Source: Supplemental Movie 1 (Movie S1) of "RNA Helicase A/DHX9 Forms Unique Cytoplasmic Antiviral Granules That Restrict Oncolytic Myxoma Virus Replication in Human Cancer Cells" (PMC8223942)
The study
The authors ask whether the cellular RNA helicase DHX9 affects the replication of myxoma virus, a rabbit poxvirus being developed as an oncolytic virus, in human cancer cell lines. They lower DHX9 with siRNAs and compare infections with and without it.

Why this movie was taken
It is the virus-only infection, with no siRNA, to be compared with four companion movies of cells given different DHX9 siRNAs. Human 786-0 renal carcinoma cells were infected for 1 h with vMyx-GFP at a low dose (MOI 0.01, about one infectious unit per 100 cells), then given fresh medium. Live imaging on an Evos microscope began about 24 h after infection. Single panel: the cell layer is in grey (transmitted light, apparently phase contrast); green is GFP made from the viral genome under a synthetic early/late poxvirus promoter, so it marks cells expressing viral genes. Frame interval, total duration and scale are not given.

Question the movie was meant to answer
In cells not treated with siRNA, how do the number, position and brightness of GFP-positive cells behave over time?

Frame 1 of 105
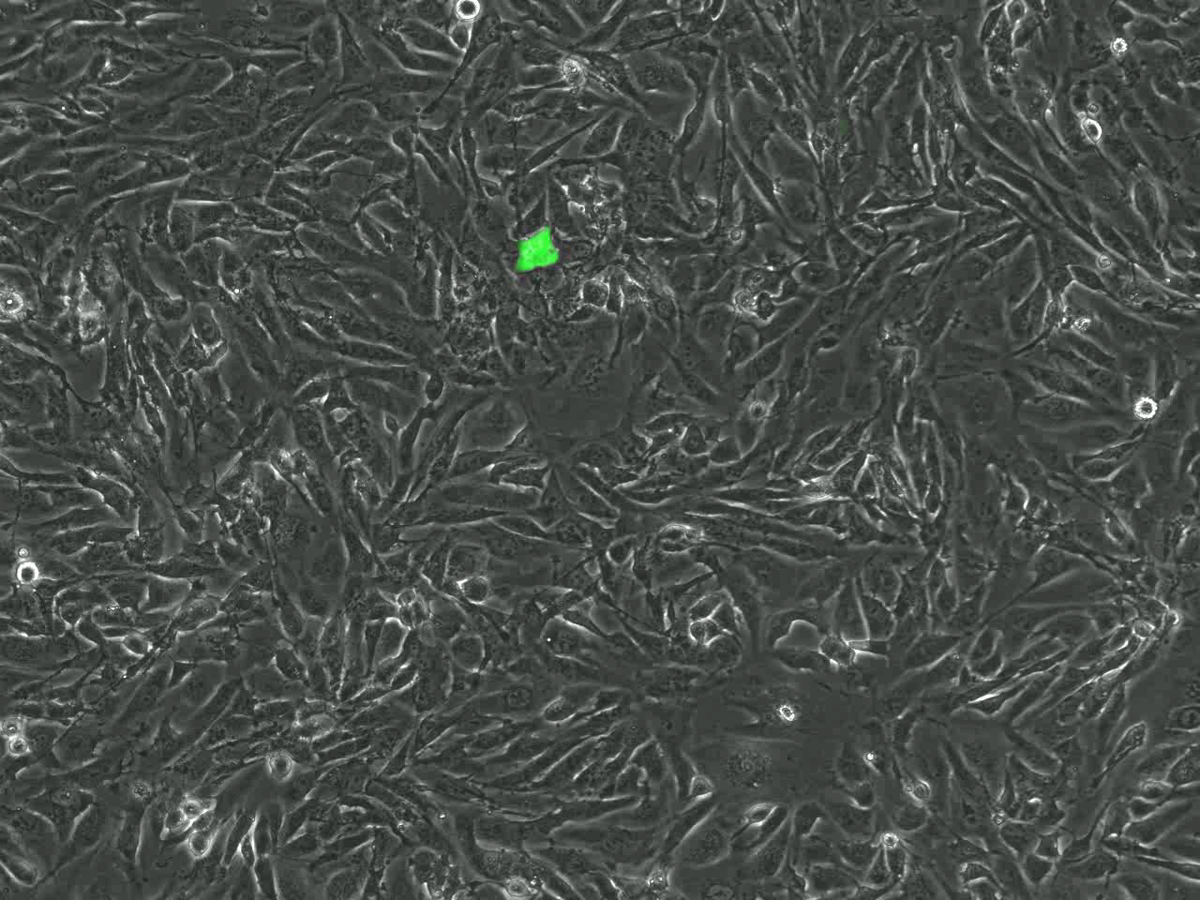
Myxoma virus has established strong gene expression in one renal carcinoma cell, while almost all of its neighbours remain GFP-negative. The 786-0 cells form a nearly confluent layer of spindle-shaped and spread cells, so a virus leaving one cell has hosts in direct contact. A few rounded, refractile cells lack GFP and are probably dividing or dying independently of infection.

Poxviruses replicate in the cytoplasm with their own transcription machinery: the incoming core transcribes early genes, DNA is copied in viral factories, then late genes supply structural proteins. In related vaccinia virus, progeny pass to adjacent cells on actin tails or travel farther through the medium; myxoma virus forms far fewer actin tails and spreads less efficiently in culture (PMC3877188). Because this promoter works early and late, GFP reports viral gene expression but does not prove that new virions are made. After about a day, the bright cell has probably reached the late phase. It looks compact and angular, perhaps from infection-induced contraction. A very faint GFP patch some distance away may be a second cell beginning expression, or weakly infected.

The sparse signal fits the low dose, so any later GFP-positive neighbours would suggest cell-to-cell spread. This no-siRNA infection sets the baseline for asking whether the cellular helicase DHX9 restrains or supports that spread.

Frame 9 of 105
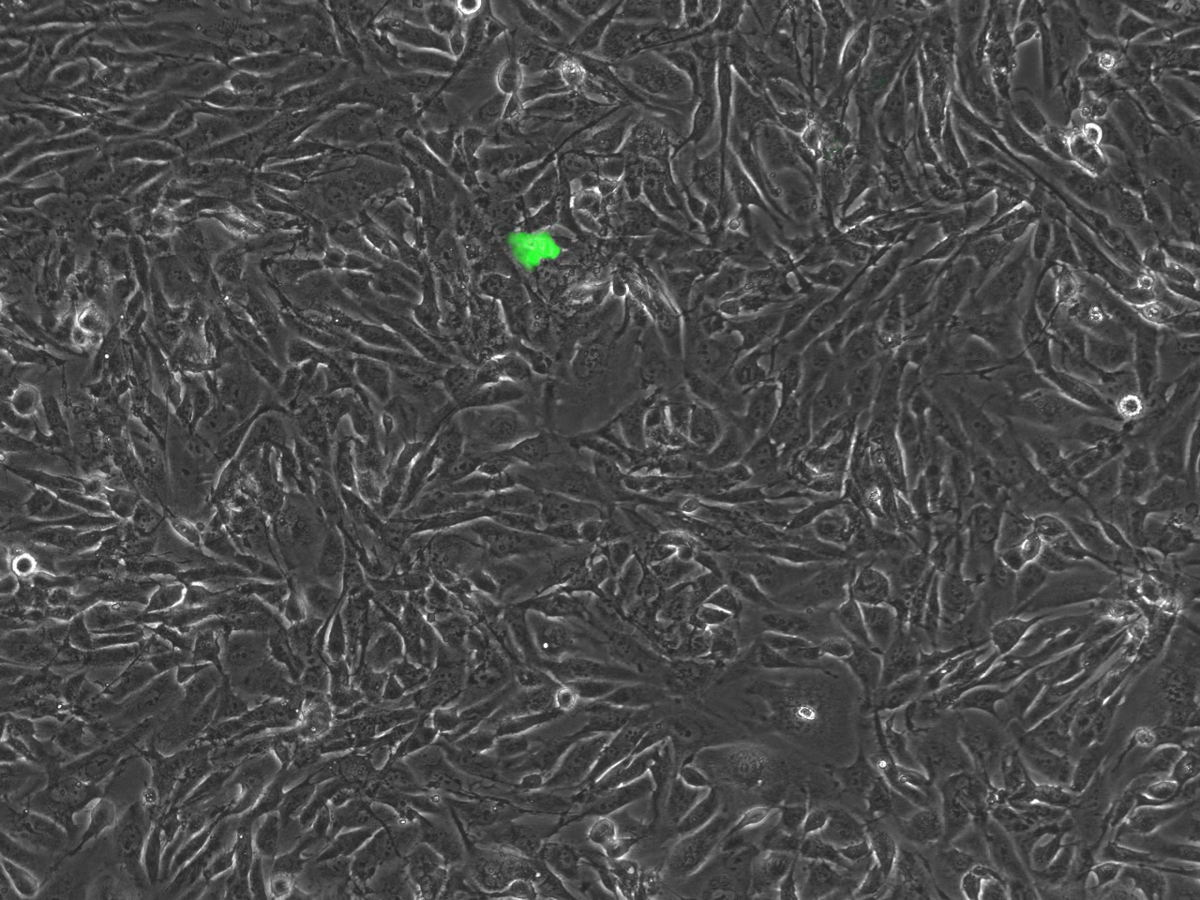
Infection is still confined to the original bright cell. It keeps strong viral GFP and stays in place, but its compact, angular body becomes lobed and ragged at the edge. The cell is therefore still changing shape. Infection could be altering its adhesion, but GFP-negative neighbours reshape too, and in another human tumour line wild-type myxoma virus did not visibly alter the actin cytoskeleton (PMC3877188), so the cause is open; blebbing before death is also possible. Its GFP looks saturated, so a further rise in expression could be hidden.

None of its immediate neighbours has become clearly GFP-positive. Either virus has not reached them, or they have not yet made enough GFP to detect; this interval cannot tell a delay from a block. The distant faint patch has not brightened and is now a few dim specks beside a granular, refractile cell, which weakens the idea of a second infection gaining strength and fits debris or a failing cell.

The uninfected cells keep migrating and rearranging. A pair of rounded cells briefly appeared far from the infected cell, probably daughters of a division, so the layer remains active and host cells are still available.

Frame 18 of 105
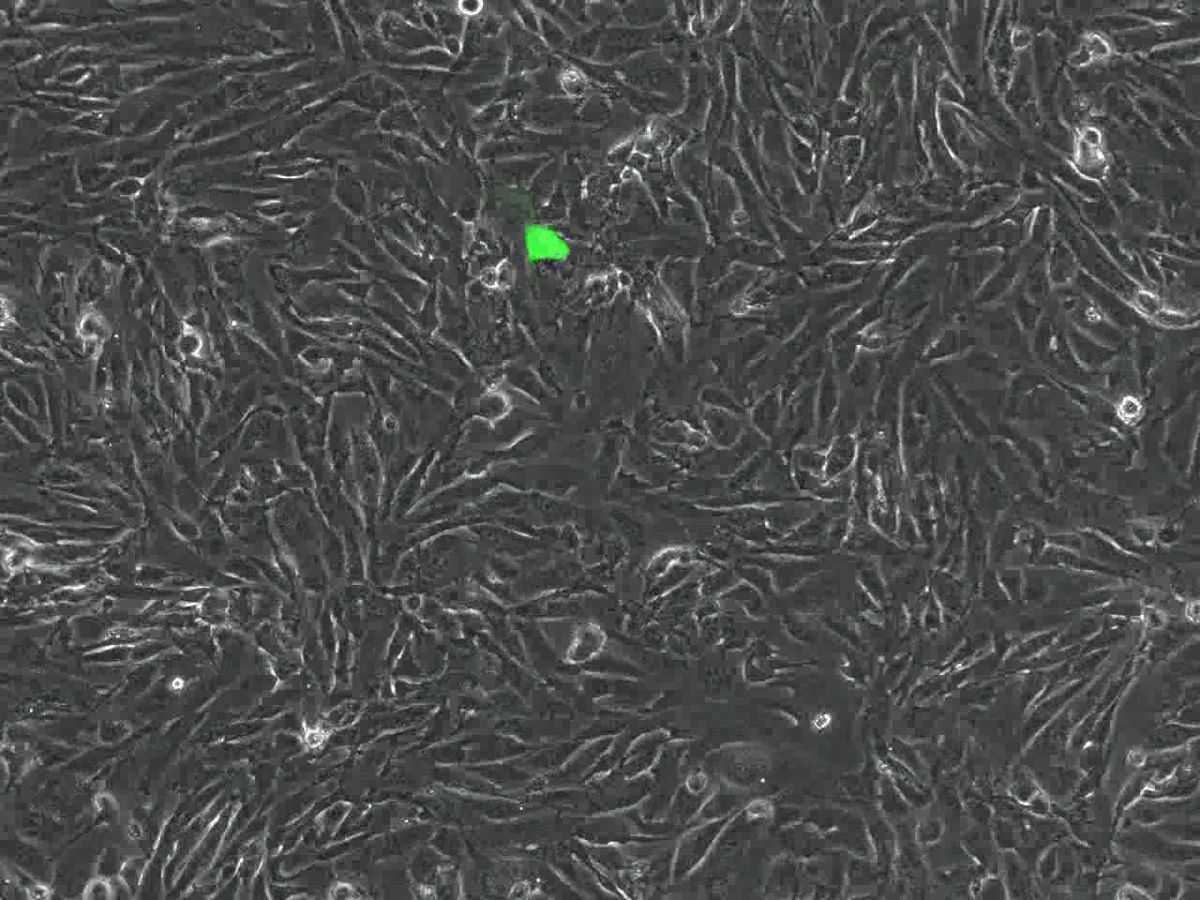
A cell next to the original infected cell now probably begins to express viral genes. Faint, diffuse GFP, barely detectable partway through the interval, now covers roughly a cell-sized area touching the bright cell. That is what early transcription from a newly entered core would look like, and its position favours local transfer of virus over a late start from the original inoculum. It could instead be a thin, spread part of the bright cell or leaked GFP; continued brightening in a separate cell body would settle this.

The original cell keeps its strong GFP but draws in its lobes to become a compact wedge, which fits contraction and weakens the blebbing idea, though image compression blurs its edge. The distant GFP specks are no longer detectable, so they probably were not a growing infection.

GFP-negative cells keep rearranging, and several round up in pairs and then lose that form, consistent with division. Uninfected hosts therefore remain active around the focus.

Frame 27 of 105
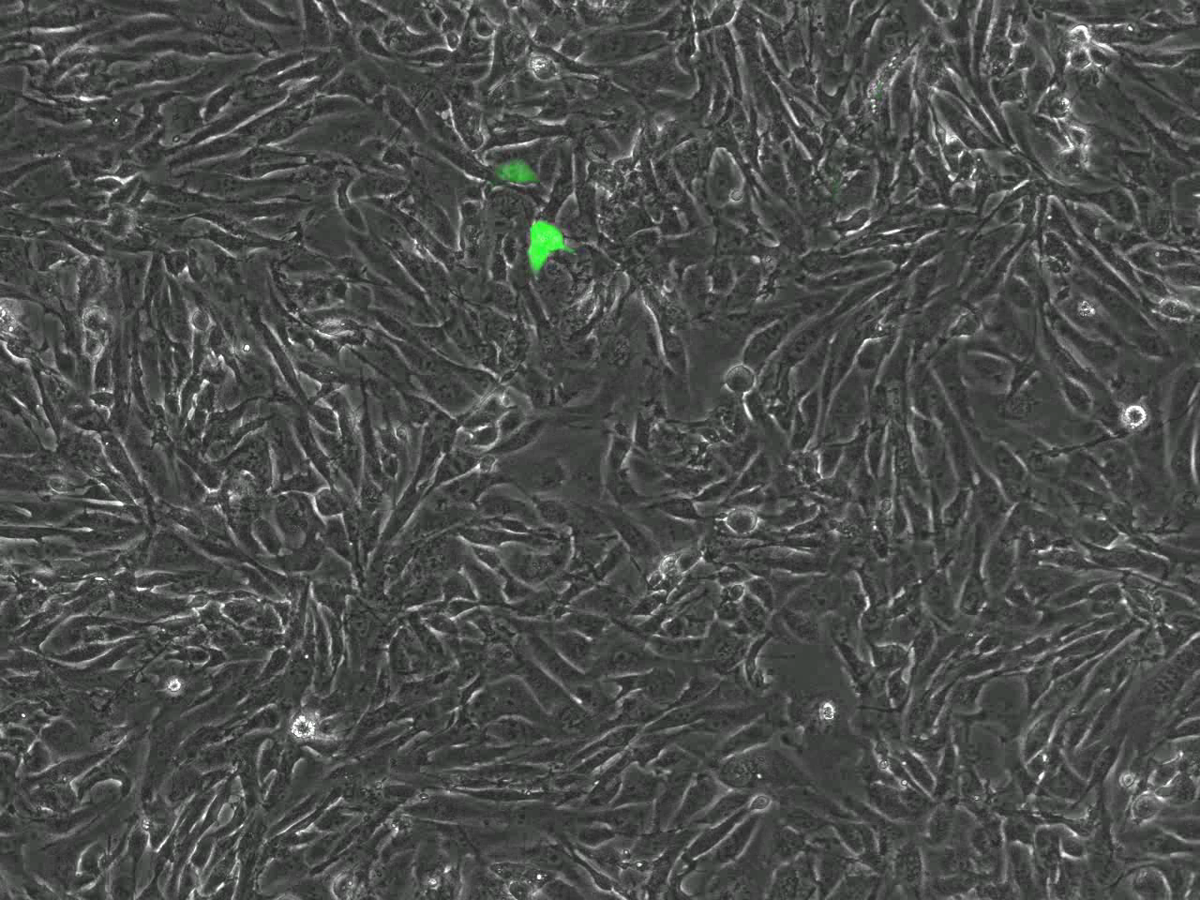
A second cell is now clearly expressing viral genes. The faint area beside the original infected cell brightens and resolves into a compact cell body, with a GFP-negative gap between the two cells. This rules against my earlier alternatives of a thin extension or leaked GFP. Rising GFP fits a cell moving through early transcription and perhaps genome replication into late expression. Its closeness to the first cell favours local spread, by direct transfer or short-range release, although a slow start from the original inoculum remains possible.

The original cell keeps its strong signal but changes from a wedge to a tapered, pointed shape, so it remains attached and is not visibly lysing. Its other neighbours remain GFP-negative, so spread is still limited.

Far from this pair, a small GFP speck briefly shines nearly as strongly as the second cell does at that moment, but fades as the second cell goes on brightening; a fainter patch lies nearby. That loss, and a size well below a whole cell, fit debris or a failing cell more than a growing infection. Uninfected cells keep rearranging, and new rounded cells among them are probably entering division.

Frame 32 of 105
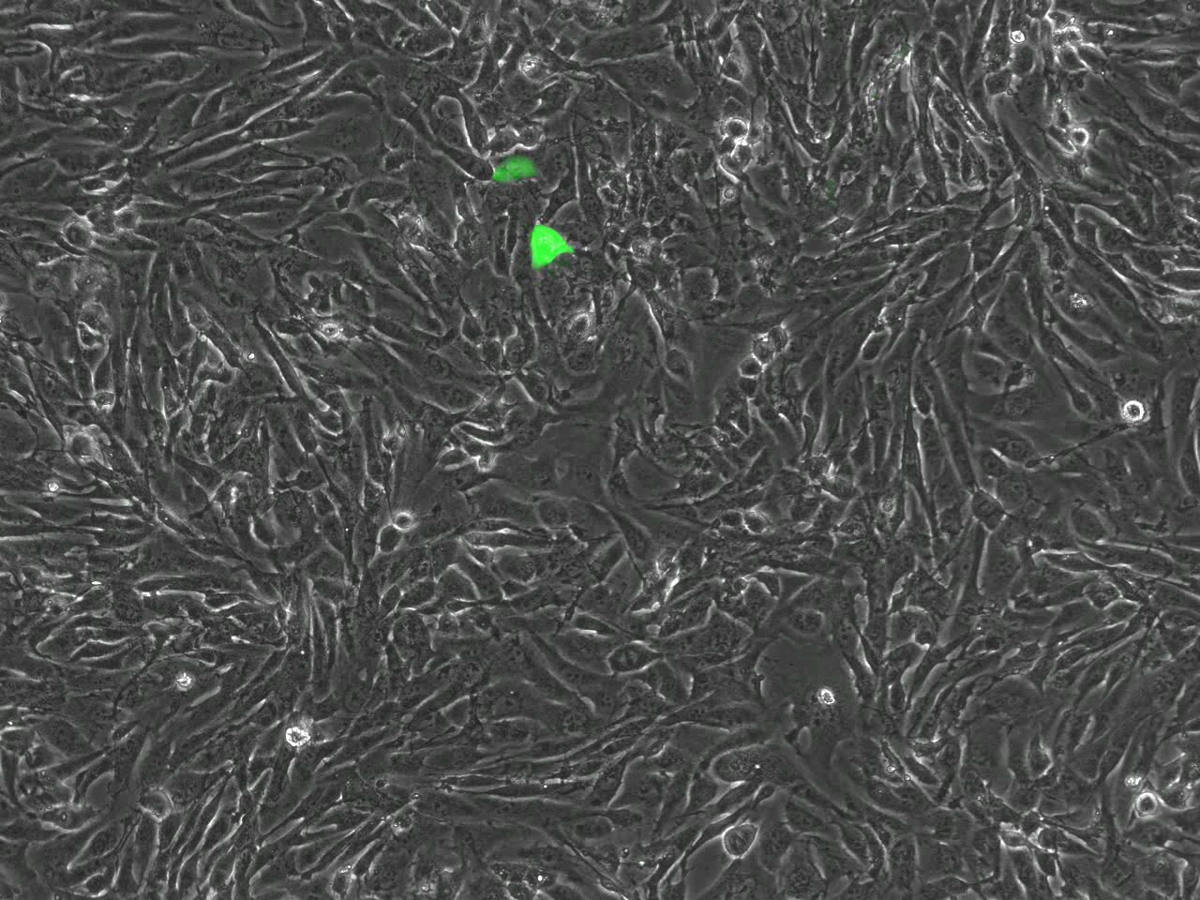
Myxoma virus gene expression continues in the same two cells, with no clear third GFP-positive cell. The second cell becomes a little larger and longer, and its total GFP rises by roughly a third while its peak brightness hardly changes. Spreading cannot raise the total, so the cell is probably still making GFP, as expected while infection progresses. The original cell stays bright and attached but draws in its lower point to form a compact triangle. This probably reflects altered cortical tension and adhesion, and the retained GFP argues against membrane rupture.

The layer holds still for most of the interval and then changes everywhere at once, because each exposure is repeated over several video frames; the abruptness says nothing about biological speed.

GFP-negative cells remain active. Near two formerly rounded cells there are now small paired or clustered cells, consistent with division, and other cells have newly rounded. The far specks stay very faint, giving no support for a growing second focus. Local spread therefore remains limited despite abundant hosts; whether virus is still in transit or early expression is below detection cannot be told.

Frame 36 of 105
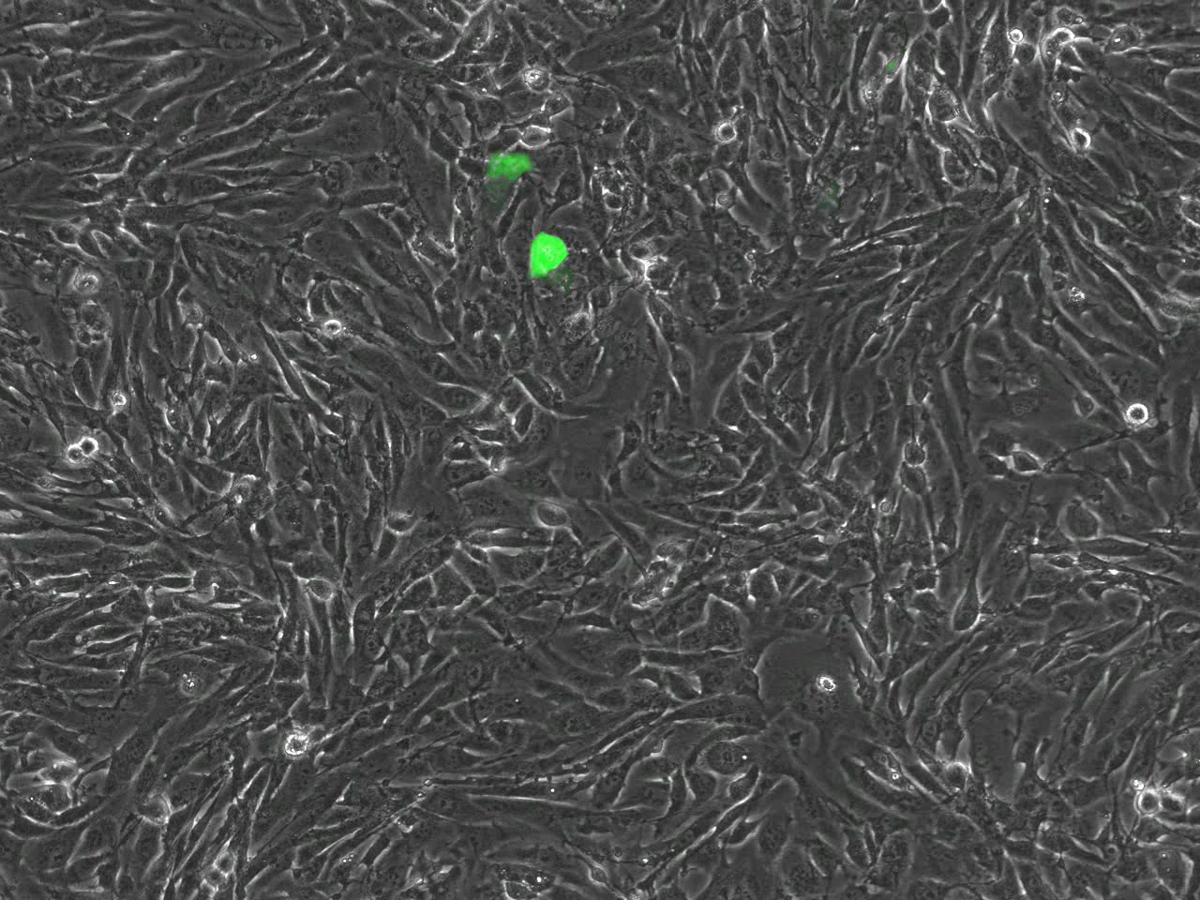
Viral gene expression may now be starting in further cells around the first two. Faint GFP appears beside the original cell, on the side facing away from the second, and another dim patch lies just below the second cell, toward the original. Both sit where virus released or transferred from an infected cell would first arrive, and early transcription would look this weak. They could instead be thin processes or shed fragments of the bright cells, so they count as new infections only if they brighten as separate bodies.

The original cell loses its sharp corner and becomes more rounded, probably through further loss of adhesion, yet keeps its strong GFP and so has not visibly lysed. The second cell becomes more uneven in outline, with similar or slightly stronger GFP.

Of the far signals, one persists as a slightly broader dim patch and another as a compact speck, so a weak distant infection is somewhat more plausible than I judged before. GFP-negative cells still round up, including a new refractile doublet consistent with division.

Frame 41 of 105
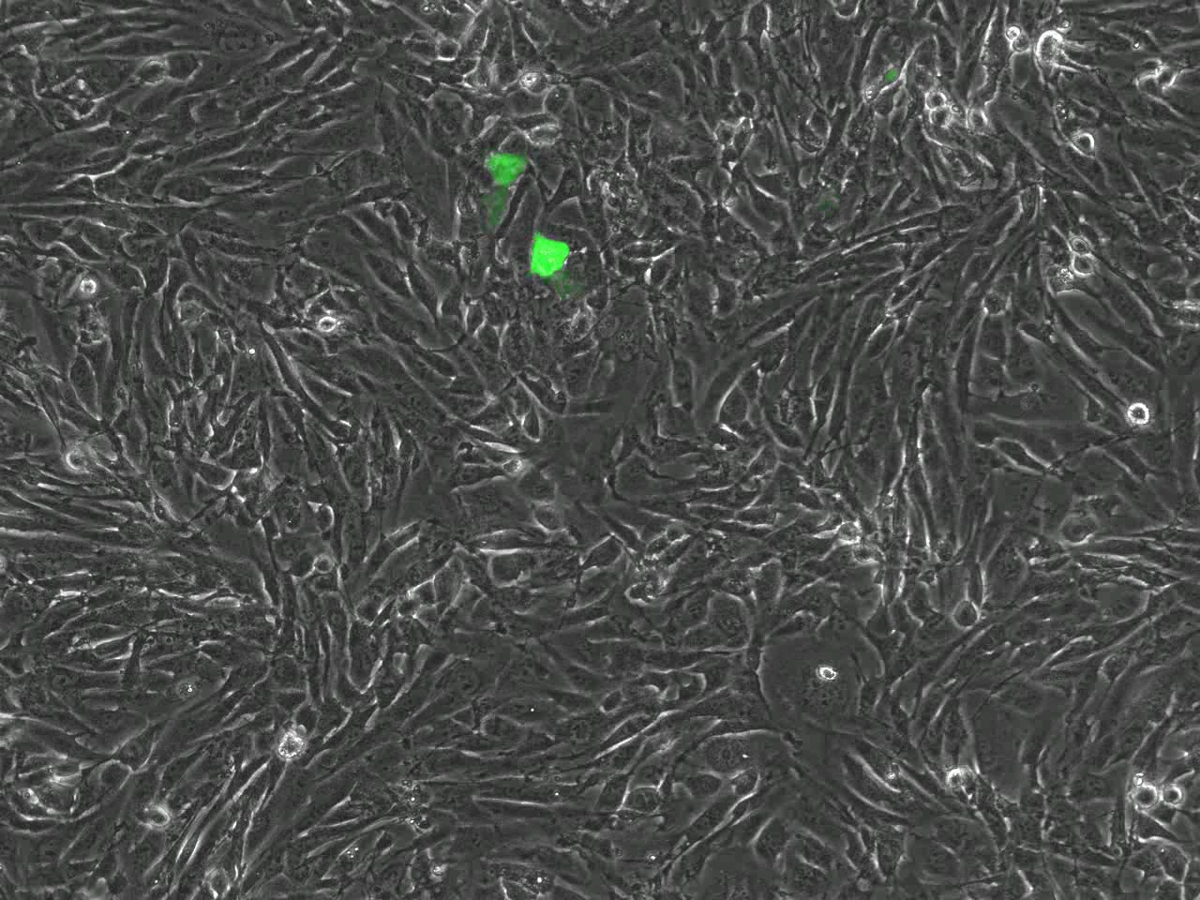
Myxoma gene expression is gaining ground next to the two established cells. The weak area below the second cell brightens and lengthens into a tapered strip reaching toward the original cell, and the weak GFP beside the original cell spreads from specks into a smooth, dim patch. Diffuse filling like this fits GFP accumulating in the cytoplasm of newly infected neighbours and makes shed fragments less likely. The strip still touches the second cell, however, so it could be that cell's own extended process. Both remain far dimmer than the original cell, as expected early in infection.

The original cell regains sharp corners while keeping its GFP, so it is still attached, and my earlier suggestion of progressive adhesion loss looks too strong. Far away, the compact speck brightens slightly, which modestly supports a separate infection, while the broader patch stays faint.

GFP-negative cells still cycle: one earlier refractile doublet has flattened back into the layer, and new rounded pairs appear elsewhere, consistent with division.

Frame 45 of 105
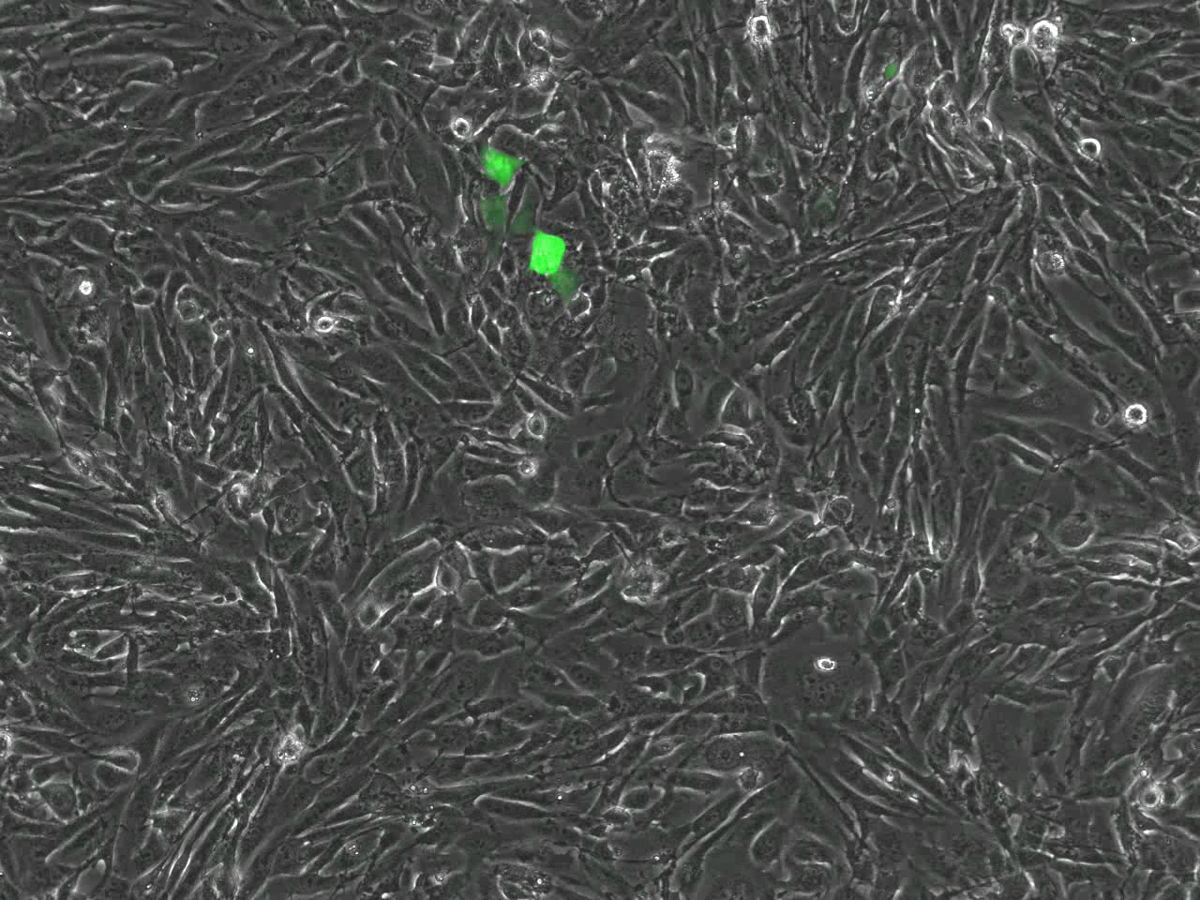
The infection is now a small cluster, with viral gene expression probably under way in three neighbours of the two established cells. The tapered strip below the second cell pulls apart into a broader, separate patch, so it is more likely a newly infected cell than that cell's own process, the alternative I left open. The patch beside the original cell brightens and takes on an elongated cell-like form, and a new dim area appears in the former GFP-negative gap between the two established cells. All three are much weaker than the original cell, as expected from recent entry, and their clustering supports local spread over independent late starts.

The second cell looks somewhat brighter and more contracted, fitting continued expression. The original cell stays bright and attached, so virus could be spreading without visible lysis of its host.

Of the two far signals, the broader one stays faint. The compact one is about as bright as the new neighbours but far smaller than any infected cell and is not enlarging into a cell, so it is more like a shrunken or failing cell than a lagging infection. GFP-negative cells round up or flatten throughout the layer, including one newly rounded next to the cluster that is probably dividing.

